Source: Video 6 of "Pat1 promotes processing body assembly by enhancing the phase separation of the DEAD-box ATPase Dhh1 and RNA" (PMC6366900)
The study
The authors work with budding yeast (Saccharomyces cerevisiae, W303 background) and purified proteins to ask how the assembly of processing bodies (PBs), cytoplasmic granules of mRNA and protein, is regulated, in particular by the DEAD-box ATPase Dhh1 and its binding partner Pat1.

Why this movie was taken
It belongs to a set of films of cells treated with hippuristanol (10 µM), a drug that inhibits the translation initiation factor eIF4A, used to test PB formation without glucose starvation. The set compares wild-type Dhh1, two Dhh1 mutants impaired in binding Pat1, and, here, cells with the DHH1 gene deleted (dhh1Δ). The marker is Dcp2-mCherry, a decapping enzyme subunit used as a PB marker; PBs are scored as fluorescent foci. One greyscale panel, wide-field fluorescence, each frame a single plane. Stated as 3 h at 5 min intervals, played at 7 frames per second; the file has only about 30 distinct frames, so the exact span is unsure. No clock or scale bar is visible in the first and last frames.

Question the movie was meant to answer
Does the distribution of Dcp2-mCherry change in cells lacking Dhh1 during hippuristanol treatment, and if so, when and where?

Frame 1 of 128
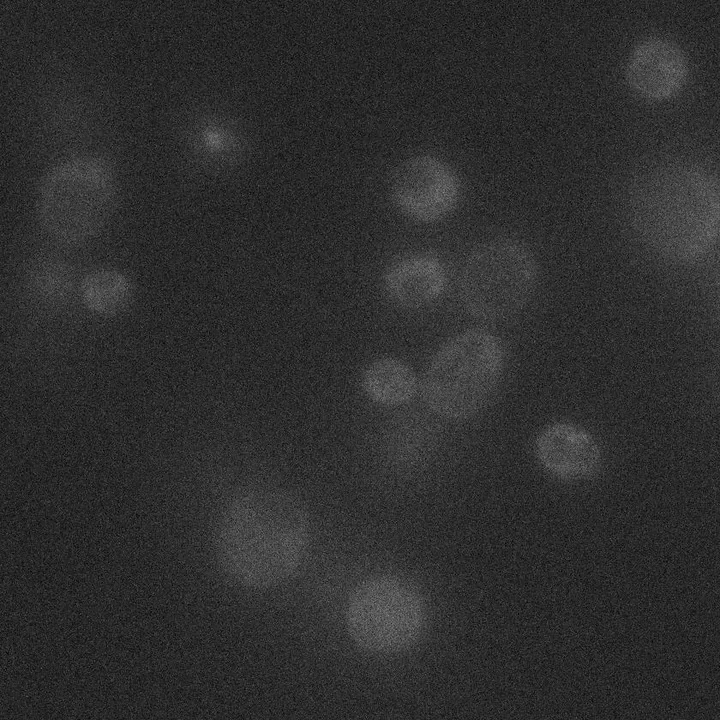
These budding yeast carry Dcp2-mCherry, which marks the catalytic subunit of the decapping enzyme that removes the mRNA 5′ cap and commits the transcript to decay. In well-fed cells most mRNAs are being translated, and Dcp2 is largely dispersed in the cytoplasm. When initiation fails, ribosomes run off and the freed mRNAs can gather with decay factors into PBs. Other work shows that Dhh1 with ATP and RNA can form PB-like droplets, and that its ATP hydrolysis drives PB disassembly [PMC5096884]; Pat1 is thought to promote assembly. Hippuristanol blocks eIF4A, so it should supply untranslated mRNA without the energy and pH changes of glucose withdrawal. Deleting DHH1 then asks whether that mRNA, with Pat1 and the other factors still present, is enough to concentrate Dcp2.

For now, Dcp2 is dispersed: nearly every cell in focus glows weakly through its cytoplasm, with no compact focus standing well clear of it. Several cells have dimmer interiors, probably vacuoles excluding the protein. The oval cell beside the central group already has two small brighter patches next to such an interior, so modest rim brightening there need not mean assembly. One small cell, apart from the central group, has a brighter centre, too broad and blurred for a sharp focus; it could be a PB or simply a cell or bud lying out of focus. A single plane can also miss foci above or below it, so this is a mostly diffuse baseline, not proof that PBs are absent.

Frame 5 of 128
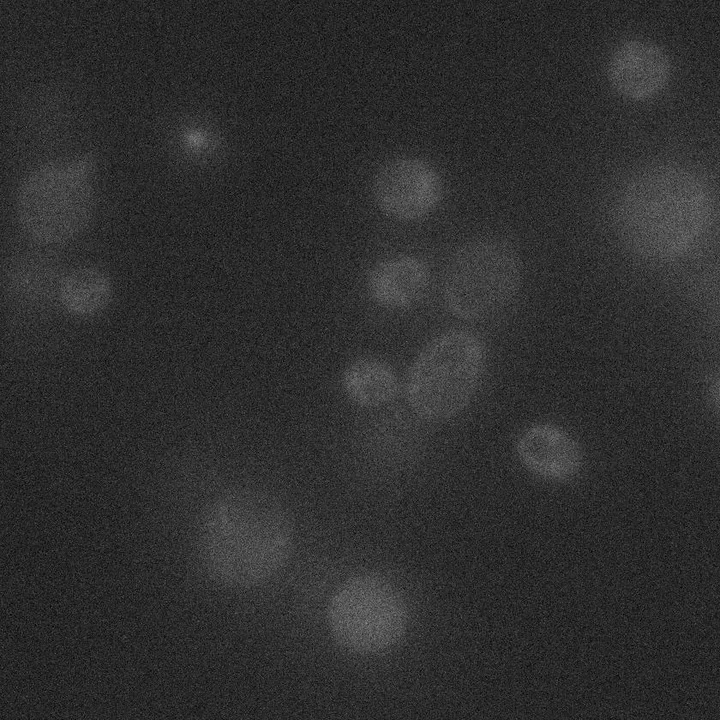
Dcp2 stays dispersed in these dhh1Δ cells: the cytoplasm of every in-focus cell is still weakly and fairly evenly lit, and no new focus stands out above the noise. Probably only one imaging step, about 5 min, has passed. In other work, blocking initiation lets ribosomes run off within minutes, so untranslated mRNA may already be accumulating, but this marker does not report translation, and the drug's onset relative to the first frame is not given. It is therefore too early to blame the missing Dhh1.

The dim interior of the oval cell beside the central group is a little clearer, which fits a vacuole excluding Dcp2 and coming into better focus. All the cells shifted together, so this is field drift, not cell movement. The small isolated cell keeps its bright centre, which therefore was not a momentary flicker; since it was there from the start, it does not show a response to the drug.

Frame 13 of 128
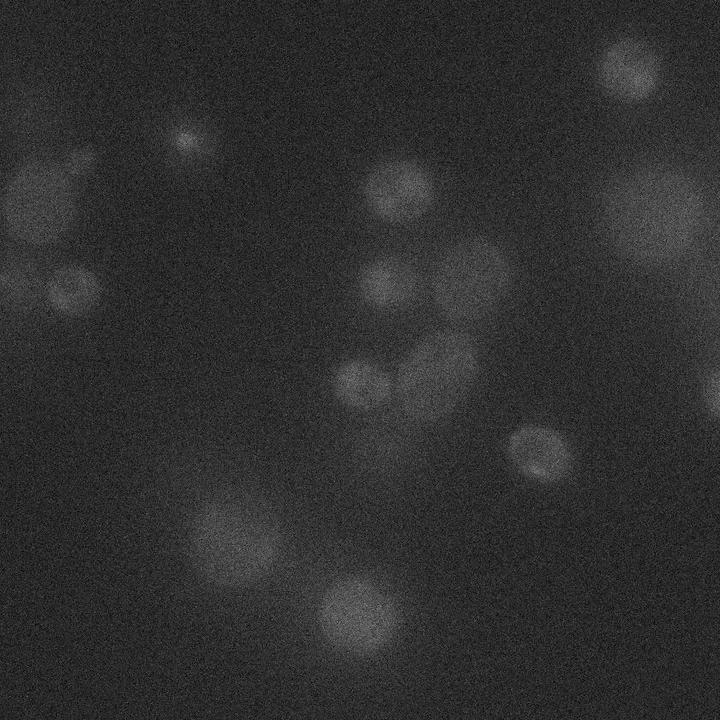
Dcp2 remains dispersed in most of these dhh1Δ cells about two imaging steps later (roughly 10 min), so any untranslated mRNA the drug has released has not drawn it into prominent foci. The oval cell standing apart from the central group shows a small brighter spot near its edge, beside the dim, probably vacuolar interior. A little Dcp2 could be gathering there, but the spot is only slightly stronger than patches this cell carried from the start, which suggests cytoplasm squeezed between vacuole and cell surface. It must persist before it counts as a PB. In the matched wild-type film a few cells already have clear Dcp2 foci by about this time, roughly eight among fifty cells. With so few cells here, the difference is still small.

The large cell on the left pushes out a narrow bulge that becomes a small rounded body by this frame. It is probably an emerging bud, which would mean that surface growth has not stopped, although a separate small cell coming into focus could look similar. In the central group, one small cell has a broader bright patch while its outline blurs, which fits a focus change better than assembly. The isolated small cell keeps its pre-existing bright centre.

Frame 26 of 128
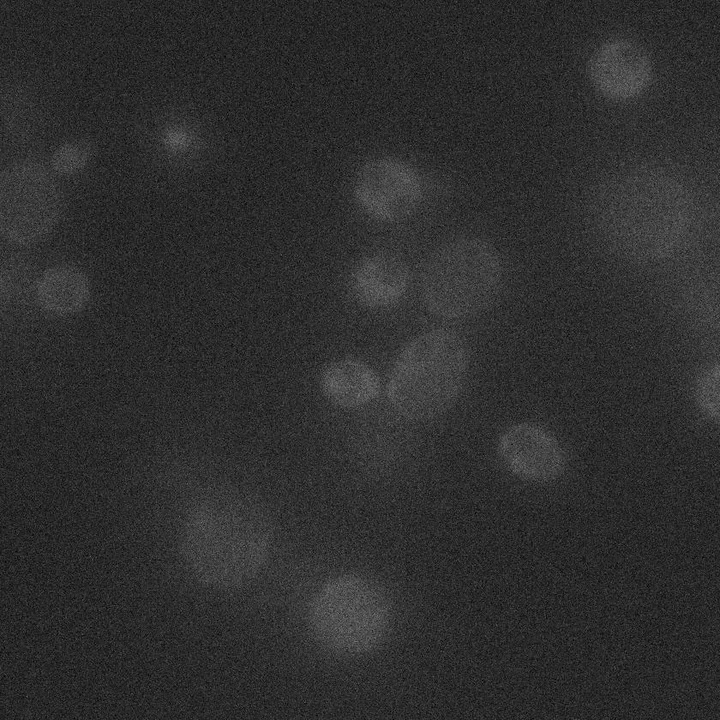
Dcp2 remains dispersed about 15 min further into the film, and the one candidate assembly did not last. The bright spot at the rim of the oval cell softened within one imaging step, glimmered weakly at the same edge at the next, and was gone by this frame, while other stretches of the rim brightened faintly. Cytoplasm shifting around a vacuole explains this better than a stable, growing PB.

The broad patch in the small central cell has likewise opened into cytoplasm curving around a dark notch, probably a vacuole, which supports the earlier focus explanation. In the matched wild-type film about fourteen foci among fifty cells are visible by now, so the drug frees enough mRNA there to start assembly; if it acts equally here, mRNA, Pat1 and the remaining decay factors are not concentrating Dcp2 without Dhh1. The probable bud on the large left cell is a little wider and separates more clearly from it, so some growth seems to continue.

The cells also look dimmer, several by about a fifth since the start; bleaching is likely, and it would make weak foci harder to detect. The isolated small cell keeps its original bright centre.

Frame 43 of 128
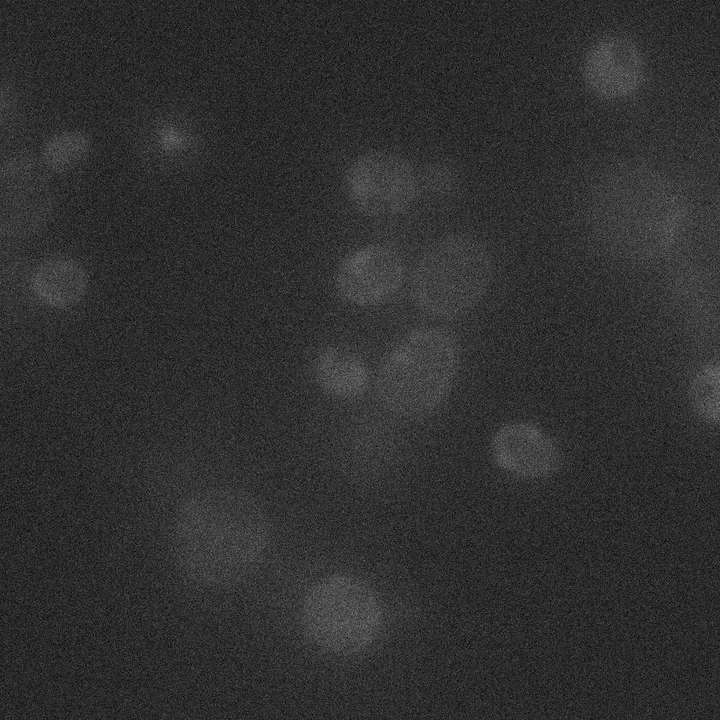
Dcp2 is still dispersed in these dhh1Δ cells roughly 20 min later (about 50 min into the film at the stated interval), with no persistent new focus. In the matched wild-type film, hippuristanol induces PBs gradually: around fourteen foci among fifty cells at this time, still fewer than later. Slow assembly therefore cannot yet be excluded here, especially with only about fifteen cells in view. If the drug has released mRNA, it may be staying in small particles with Dcp2 and its partners, lacking the Dhh1 contacts that would gather them.

The small notched cell in the central group now looks larger and sharper, its Dcp2 forming a bright curved band beside a dim, probably vacuolar region. The band changes shape between imaging steps instead of condensing into a spot, which fits the cell tilting or passing through the focal plane. The upper outlying cell keeps a similar dim notch. The small isolated cell keeps its original bright centre.

The probable bud on the large left cell has widened to roughly one and a half times its diameter of 35 min ago, and a faint, blurred small body now lies against the top cell of the central group. If these are buds, translation is probably restrained but not fully stopped, or growth is drawing on proteins already made.

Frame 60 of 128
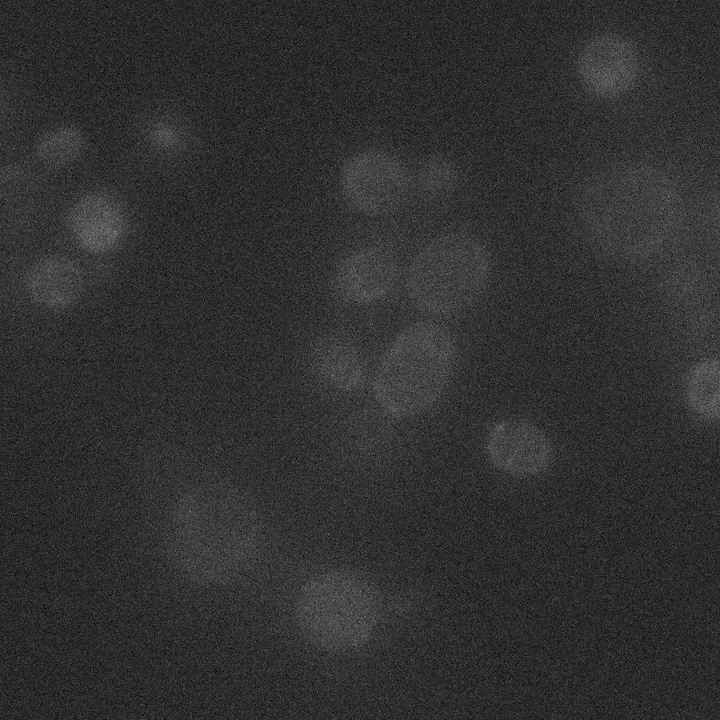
Dcp2 remains dispersed in these dhh1Δ cells through another 20 min or so (about 70 min in, at the stated interval), so prolonged exposure still yields no persistent focus. Faint bright points at the edges of the oval cell and the large central cell are close to noise and need to persist before they count as PBs. The curved band in the small central cell has blurred without condensing, which again fits cytoplasm around a vacuole going out of focus.

A full-sized cell appears between the left-hand cells within one imaging step, far too fast for budding; it must have floated or settled into view. Its Dcp2 is also largely diffuse. It is brighter than its neighbours, perhaps because it has been bleached less, though expression varies between cells. The small body on the top cell of the central group is easier to see and stays attached in position, as a slowly enlarging bud would, although a change of focus could contribute.

The isolated small cell's bright centre is fading by about the same fraction as the cytoplasm of other cells and is only slightly wider. Bleaching with mild defocus is enough to explain it, so nothing suggests that an assembly is dissolving.

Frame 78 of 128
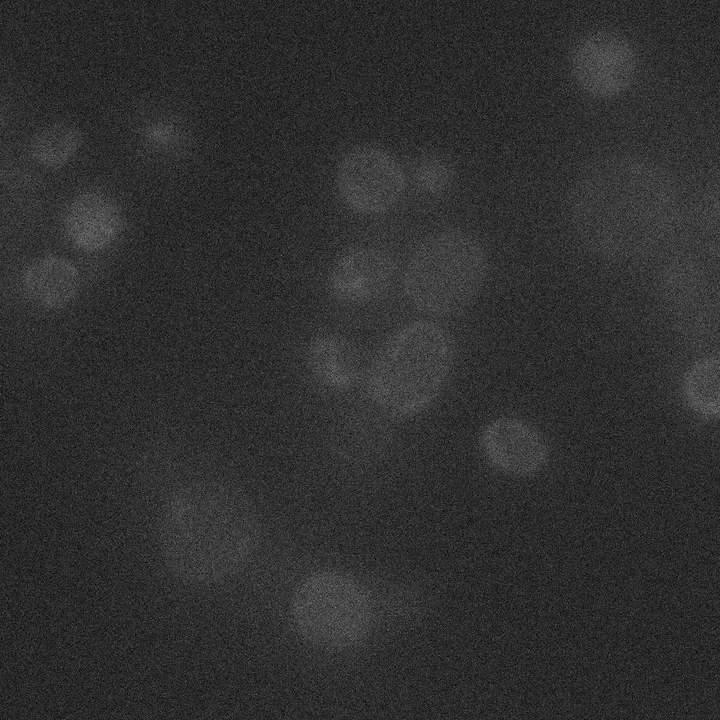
Dcp2 still does not gather into lasting foci in these dhh1Δ cells, now roughly 90 min in at the stated interval, while the matched wild-type film has about eighteen foci among fifty cells. The faint points at the edge of the oval cell were gone by the next imaging step, and that cell has stayed nearly evenly lit since. The large central cell's edge brightening comes and goes without sharpening, so neither cell supports a PB.

In the small cell left of the central pair, the one that showed the curved band, Dcp2 shows a patch that appears on one side, evens out, then returns elsewhere as a broad, soft brightening. A small, mobile Dcp2 assembly is possible, but cytoplasm shifting around a vacuole as focus changes fits better; the small cell below likewise shows a crescent around a dim notch.

The isolated small cell keeps its blurred bright centre, which goes on fading slowly with the rest of the field. The newcomer on the left stays put with diffuse Dcp2, as expected for a settled cell. The probable bud on the far left now shows a rim around a dim interior and is no longer clearly enlarging.

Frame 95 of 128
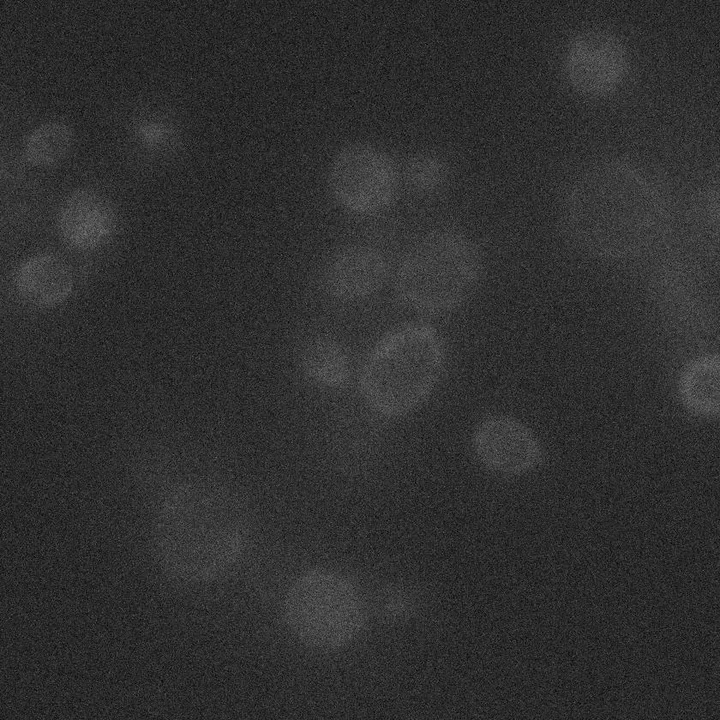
One dhh1Δ cell gathers Dcp2 into a compact focus shortly before this frame, the best PB candidate so far, while its neighbours keep Dcp2 dispersed, roughly 110 min in at the stated interval. In the small cell left of the central pair, a faint point appears low on one edge, then another on the opposite side; one step later, at about 105 min, a sharp bright spot with a dimmer companion lies on that side, and by the next step it is gone. This corrects my earlier reading: a small, mobile Dcp2 assembly now fits that cell better than cytoplasm shifting around a vacuole alone.

Edc3 and Lsm4, which other work shows can scaffold PBs [PMC8910029], or Pat1 could hold such a cluster together without Dhh1, but probably too weakly for it to grow. Five-minute sampling cannot show whether it dissolved or left the plane. In the companion film of the Dhh1-R295D mutant, a few isolated Dcp2 foci also appear only late, so a rare, delayed cluster is not peculiar to this cell. The wild-type film has nearly thirty foci among fifty cells by now.

The large central cell shows a brighter rim around a dim interior, probably cytoplasm surrounding a vacuole, without forming a focus.

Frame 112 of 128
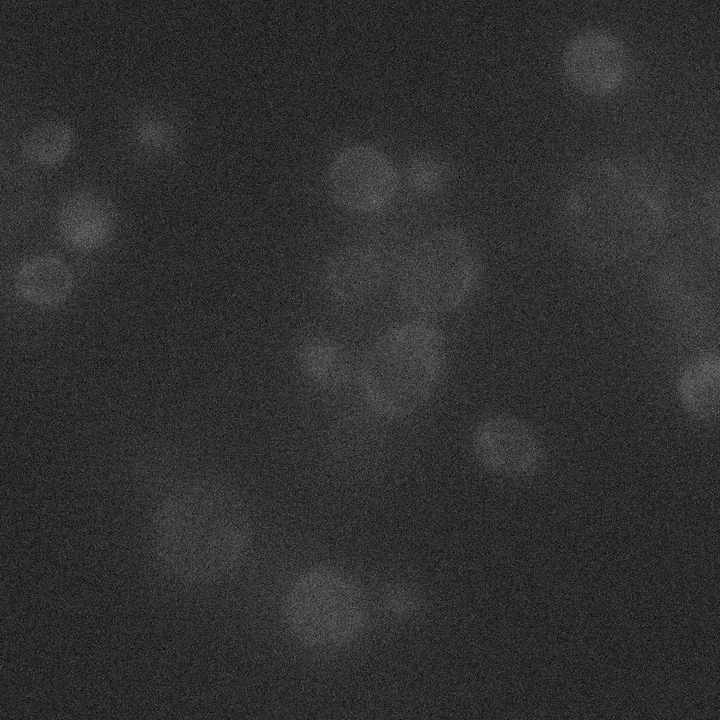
Dcp2 again gathers only briefly in these dhh1Δ cells, roughly 130 min in at the stated interval, and the population stays dispersed, whereas the matched wild-type film has about forty foci among fifty cells. In the oval cell, a tiny sharp point appears at the edge facing the central group at about 120 min, leaves a softer brightening in the same place one step later, and is then gone. It stands out as strongly from its cytoplasm as many of the wild-type foci, and its return in weaker form makes noise unlikely, so a small Dcp2 cluster at the cell edge is plausible.

The small cell left of the central pair shows faint edge brightening midway, then evens out, and its earlier compact focus does not return. Without Dhh1, any Dcp2 clusters probably nucleate weakly and fail to grow, although movement out of the plane could also end each sighting.

Soft patches show in the large blurred cell on the right. They could be out-of-focus assemblies or cytoplasm between vacuoles, and need to sharpen or persist before they count as PBs. A small blurred body beside the lowest cell has become slowly more visible and stays against it, probably another bud or a small cell coming into focus.

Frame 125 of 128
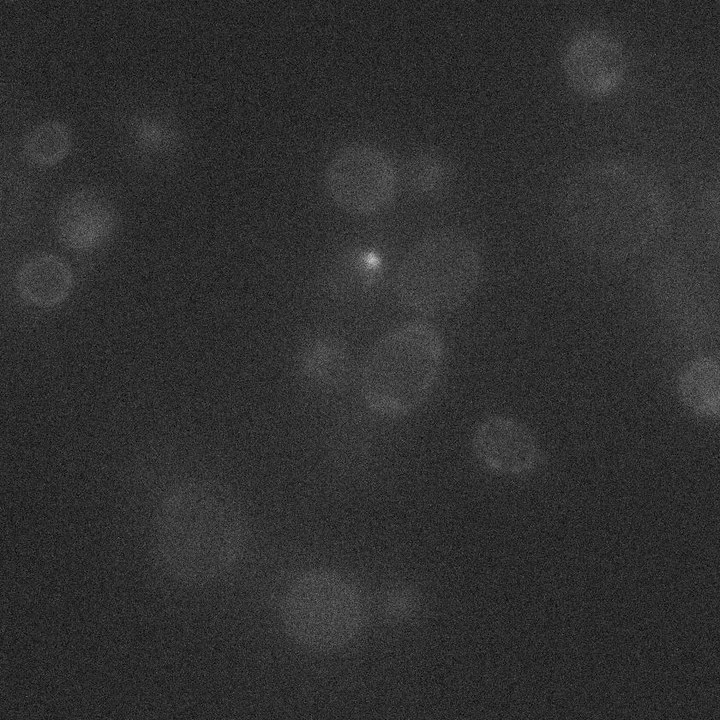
One dhh1Δ cell now shows the strongest Dcp2 focus of the film, roughly 145 min in at the stated interval, while its neighbours keep Dcp2 dispersed. It is the same small cell, left of the central pair, that showed the compact focus at about 105 min. Dcp2 is even there at first, brightens softly on the side facing its paler large neighbour, and one step later shines there as a compact, intense spot, on the same side of the cell as before. Its size and halo rule out noise. A PB is plausible, perhaps held together by Pat1, Edc3 or Lsm4, so losing Dhh1 may make large assemblies rare rather than impossible.

The rest of that cell is dim and blurred, but it was already so before the spot appeared, and the light gained by the spot far exceeds what the surrounding cytoplasm lost. Much of the structure therefore probably moved into the plane, perhaps a cluster that has persisted or grown out of focus since the earlier sighting, rather than condensing from the visible cytoplasm within five minutes. A non-PB aggregate would look similar.

The oval cell shows only passing brightenings at its edge. The soft patches in the large blurred cell have faded without sharpening, so they gain no support as PBs. Several cells show Dcp2 rimming dim, probably vacuolar interiors.

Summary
Dcp2 is part of the decapping machinery. When initiation fails, untranslated mRNA can collect with Dcp2, Pat1 and other decay factors into PBs, and other work places ATP- and RNA-bound Dhh1 at the centre of that assembly. Here hippuristanol should free mRNA from ribosomes while Dhh1 is missing. Dcp2 began dispersed through the cytoplasm (frame 1) and stayed dispersed in most cells for roughly 145 min at the stated interval. One small isolated cell had a blurred bright centre from the start, which faded with the rest of the field. Exceptions were few and late: a compact focus seen once in a small central-group cell at about 105 min, a tiny edge point in the oval cell at about 120 min, and one intense focus at about 145 min (frame 125) in the same small cell as the first. A rim spot in the oval cell at about 15 min (frame 13) was hardly stronger than patches already there. Without Dhh1, Dcp2 clusters probably nucleate rarely and seldom grow, leaving mRNA and decay factors in particles too small to see.

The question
For most cells, no: Dcp2-mCherry keeps its diffuse distribution, as frames 1, 60 and 95 show. It changes locally and late, most clearly in frame 125, in one small cell left of the central pair. The matched wild-type film gives the contrast: its Dcp2 foci appear from about 15 min and climb to roughly forty among fifty cells by 130–145 min, so the treatment works there. The weak response here therefore fits loss of Dhh1, although this film does not itself report translation. The movie shows no sustained, population-wide PB response without Dhh1, but not that PBs are impossible. Single planes, shifting focus, dimming signal and only about fifteen cells could hide or mimic foci, and the film ends on the late focus, so its persistence is untested.

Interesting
The late foci recur in one cell (about 105 and 145 min). The final spot gains far more light than the nearby cytoplasm loses, so it was probably at least partly assembled out of the plane. In the companion films of Dhh1 mutants impaired in binding Pat1, bright Dcp2 foci likewise stay rare until about 70 min and increase late, so a slow, Dhh1-independent route through Edc3, Lsm4 or Pat1 is possible. I am moderately sure this is a real Dcp2 structure, less sure it is a PB. Z-stacks, mRNA and Edc3 co-labelling, and dhh1Δ edc3Δ lsm4ΔC cells would test this.

A small body emerges from the large left cell by frame 13, widens about one and a half times by frame 43 and then stops enlarging; fainter bodies appear beside two other cells. They are probably buds, and small buds also emerge in the wild-type film, so growth may be slowed rather than abolished. Confidence is moderate to low; a cell-wall stain and a translation assay would show it.

In-focus cells lose roughly a third of their Dcp2 signal. Bleaching is the likeliest cause, but Dcp2 turnover without new synthesis could add to it; the brighter cell that settles into view by frame 60 fits less bleaching. Confidence is low. Sparsely imaged controls and immunoblots of Dcp2 would separate these.

